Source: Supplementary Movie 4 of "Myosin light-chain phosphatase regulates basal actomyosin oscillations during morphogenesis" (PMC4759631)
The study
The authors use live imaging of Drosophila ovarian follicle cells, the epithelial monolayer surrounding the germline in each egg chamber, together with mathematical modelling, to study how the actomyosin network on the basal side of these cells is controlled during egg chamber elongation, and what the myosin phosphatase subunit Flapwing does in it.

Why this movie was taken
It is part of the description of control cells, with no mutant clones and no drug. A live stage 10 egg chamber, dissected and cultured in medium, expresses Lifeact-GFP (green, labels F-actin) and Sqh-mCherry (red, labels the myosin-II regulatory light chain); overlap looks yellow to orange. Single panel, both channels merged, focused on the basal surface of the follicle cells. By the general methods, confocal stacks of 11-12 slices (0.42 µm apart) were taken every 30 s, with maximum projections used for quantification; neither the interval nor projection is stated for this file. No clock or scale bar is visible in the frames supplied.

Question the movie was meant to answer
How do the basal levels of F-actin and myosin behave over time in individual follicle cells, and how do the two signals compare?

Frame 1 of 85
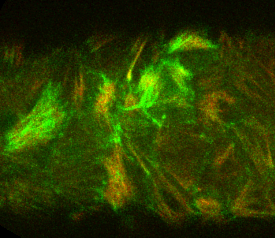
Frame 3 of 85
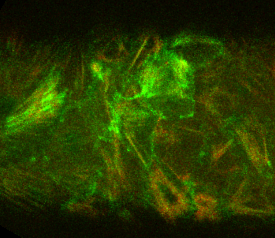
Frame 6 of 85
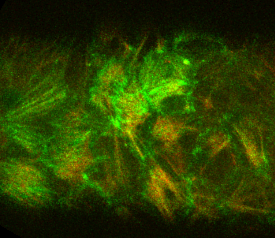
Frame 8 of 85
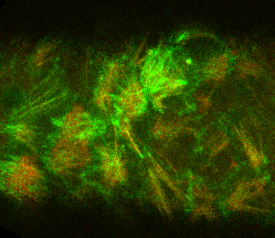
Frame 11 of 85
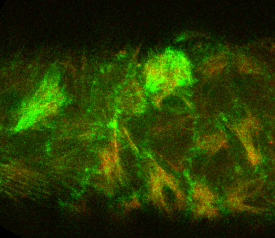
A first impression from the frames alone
One cell's basal bundles change from transverse or oblique fans to fibres parallel to the egg chamber edge. Seen: in frames 1-17 this cell's fibres fan steeply from its lower corner. By frames 27-29 the F-actin is a band along the edge, and in frames 63-75 distinct fibres in the band and lobe run nearly parallel to that edge. Established: basal stress fibres at these stages usually lie across the long axis and are thought to restrain widening. Inference: if the visible edges mark the long axis, this cell has turned its fibre axis by a large angle within the movie while its neighbours keep steep bundles, so its contraction would no longer restrain widening. Rolling and surface curvature could exaggerate the turn.

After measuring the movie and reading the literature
One cell's actin fan briefly lies lengthwise
In one of four measured spots on a fly egg chamber, a cell's splayed actin fibres came to lie mostly along the chamber for part of the film and then became mixed again, which resembles the fan and crescent reshuffling already described around this stage.

Basal actin bundles of follicle cells normally run around the egg chamber and are thought to keep it narrow. The first reader saw one Lifeact-rich cell turn its bundles to lie along the chamber.

Two tests that the claim needs cannot be run: there is no membrane marker to prove cell identity, and no z-stack to unroll the surface. A third went partly against it: with edge effects removed, the supposed transverse start is hardly steeper than a fibre-free null (0.53-0.56 against 0.48-0.51 in frames 9-26).

The late state is real. With edges removed, flat fibres outweigh steep ones in 16 of 16 frames (62-77), though by less than first measured (flat 0.51-0.55, null 0.42-0.44). When frame 65 accidentally exposes about 18 pixels more surface, the band stays flat, so clipping does not explain it. Of four boxes measured, only this cell turned; the other three had flat above steep in 0, 0 and 1 of 16 late frames. The left third of the field, however, was flat or mixed for most of the film.

The claim must be narrowed. The start is a splayed fan, with lengthwise fibres on its lower side in frames 5-8. Frames 27-45 are not secure, because clipping the fan of frames 16-22 in software imitates the band. The change reverses: flat exceeds steep in only 1 of the last 8 frames. In frames 64-80 the network is a C or ring around a dark oval, so "crescent" is better than "rotated bundle". The lower lobe may belong to another cell.

No repeat was tracked in three independent movies; Movies 5 and 6 are this film split by channel. The Moesin-GFP control shows lengthwise and bent bundles by eye.

The source paper says bundles become fan-shaped and turn 90 degrees by S11, reverting at S12. Fixed tissue shows S11 crescents and fans, and live work reports temporary loss of transverse polarity from late S10B. None of Figures 1, 4, 5 and 7 plots orientation over time.

Seen: one cell's orientation mix shifts, then reverts. Inferred: it belongs to the known S10B-S11 remodelling; the caption says only S10. Untested: cause, whether fibres rotate or regrow, and any loss of restraint on widening. What is left as new is the reversible one-cell timing, from one cell.

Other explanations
1. Optical clipping at the curved edge. For: software clipping of frames 16-22 imitates the mid-movie band, and rolling moves the edge. Against: the band stays flat when frame 65 exposes more surface. Likely contributes in frames 27-45; about 0.1 for 62-77.
2. Edges of a bright band read as fibres. For: edge removal and erosion lowered the late flat share to 0.51-0.55. Against: still above the null in the mean and in 16 of 16 frames; separate fibres visible. About 0.05.
3. Foreshortening. Stack depth about 4.6 um; for an assumed radius of 75 um, compression is about 6 percent (inference). Under 0.05.
4. Band or lobe from another cell. For: low overlap at frames 61 and 70, outlines below the cell in frames 2-10. Against: the upper band stays in place. About 0.2 for the lobe, 0.1 for the band; a membrane marker would decide.
5. Response to neighbours or to culture stress. For: control cells reorient around integrin-mutant cells; the left third is disordered and mean red falls from 47 to 36, which bleaching could also give. Not testable here; about 0.15.
6. High Lifeact alters this cell. Against: lengthwise bundles also under Moesin-GFP. About 0.1.
Rivals concern different parts of the record and can overlap, so these do not sum to one.

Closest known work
PMC6852995 (opened), nearest in form: fixed tissue with S10b condensations, S11 crescent- or fan-shaped condensations, S12 transverse again. Differs: no single cell followed in time.
PMC4759631 (source, opened): states the 90 deg fan transition and its reversal at S12. Differs: stage-level statement.
PMC11001887 (opened), nearest in live imaging: from late S10B, loss of dorsoventral polarity of basal actomyosin (0.5-1 h ruffling phase), then recovery, with non-linear networks. Differs: posterior tissue wave, not one cell among steep neighbours.
PMC7263567 (opened): control cells reorient stress fibres around integrin-mutant cells in 80 percent of 15 cases. Differs: needs mutant neighbours.
PMC7174421, PMC7961075 and PMC5399299: search results only, not opened. The study cited as ref. 12 was not found by search.
Left as new: only the live, reversible, one-cell timing, from one cell.

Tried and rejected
Reading the frame 27-45 band as turned fibres: not secure, clipping imitates it. A coherent steep start: rejected, close to the null. A lasting turn: rejected, frames 78-85 are mixed. First null (5 px smoothing): variable, S up to 0.24, so replaced by the edge-corrected test. Movies 5 and 6 as repeats: rejected, same film. Fixed-window turn counts as repetition: rejected, drift. Red channel as independent support: it follows green (flat 0.53, 63-77), but bleed-through cannot be excluded. Automatic mask as proof of identity: rejected.

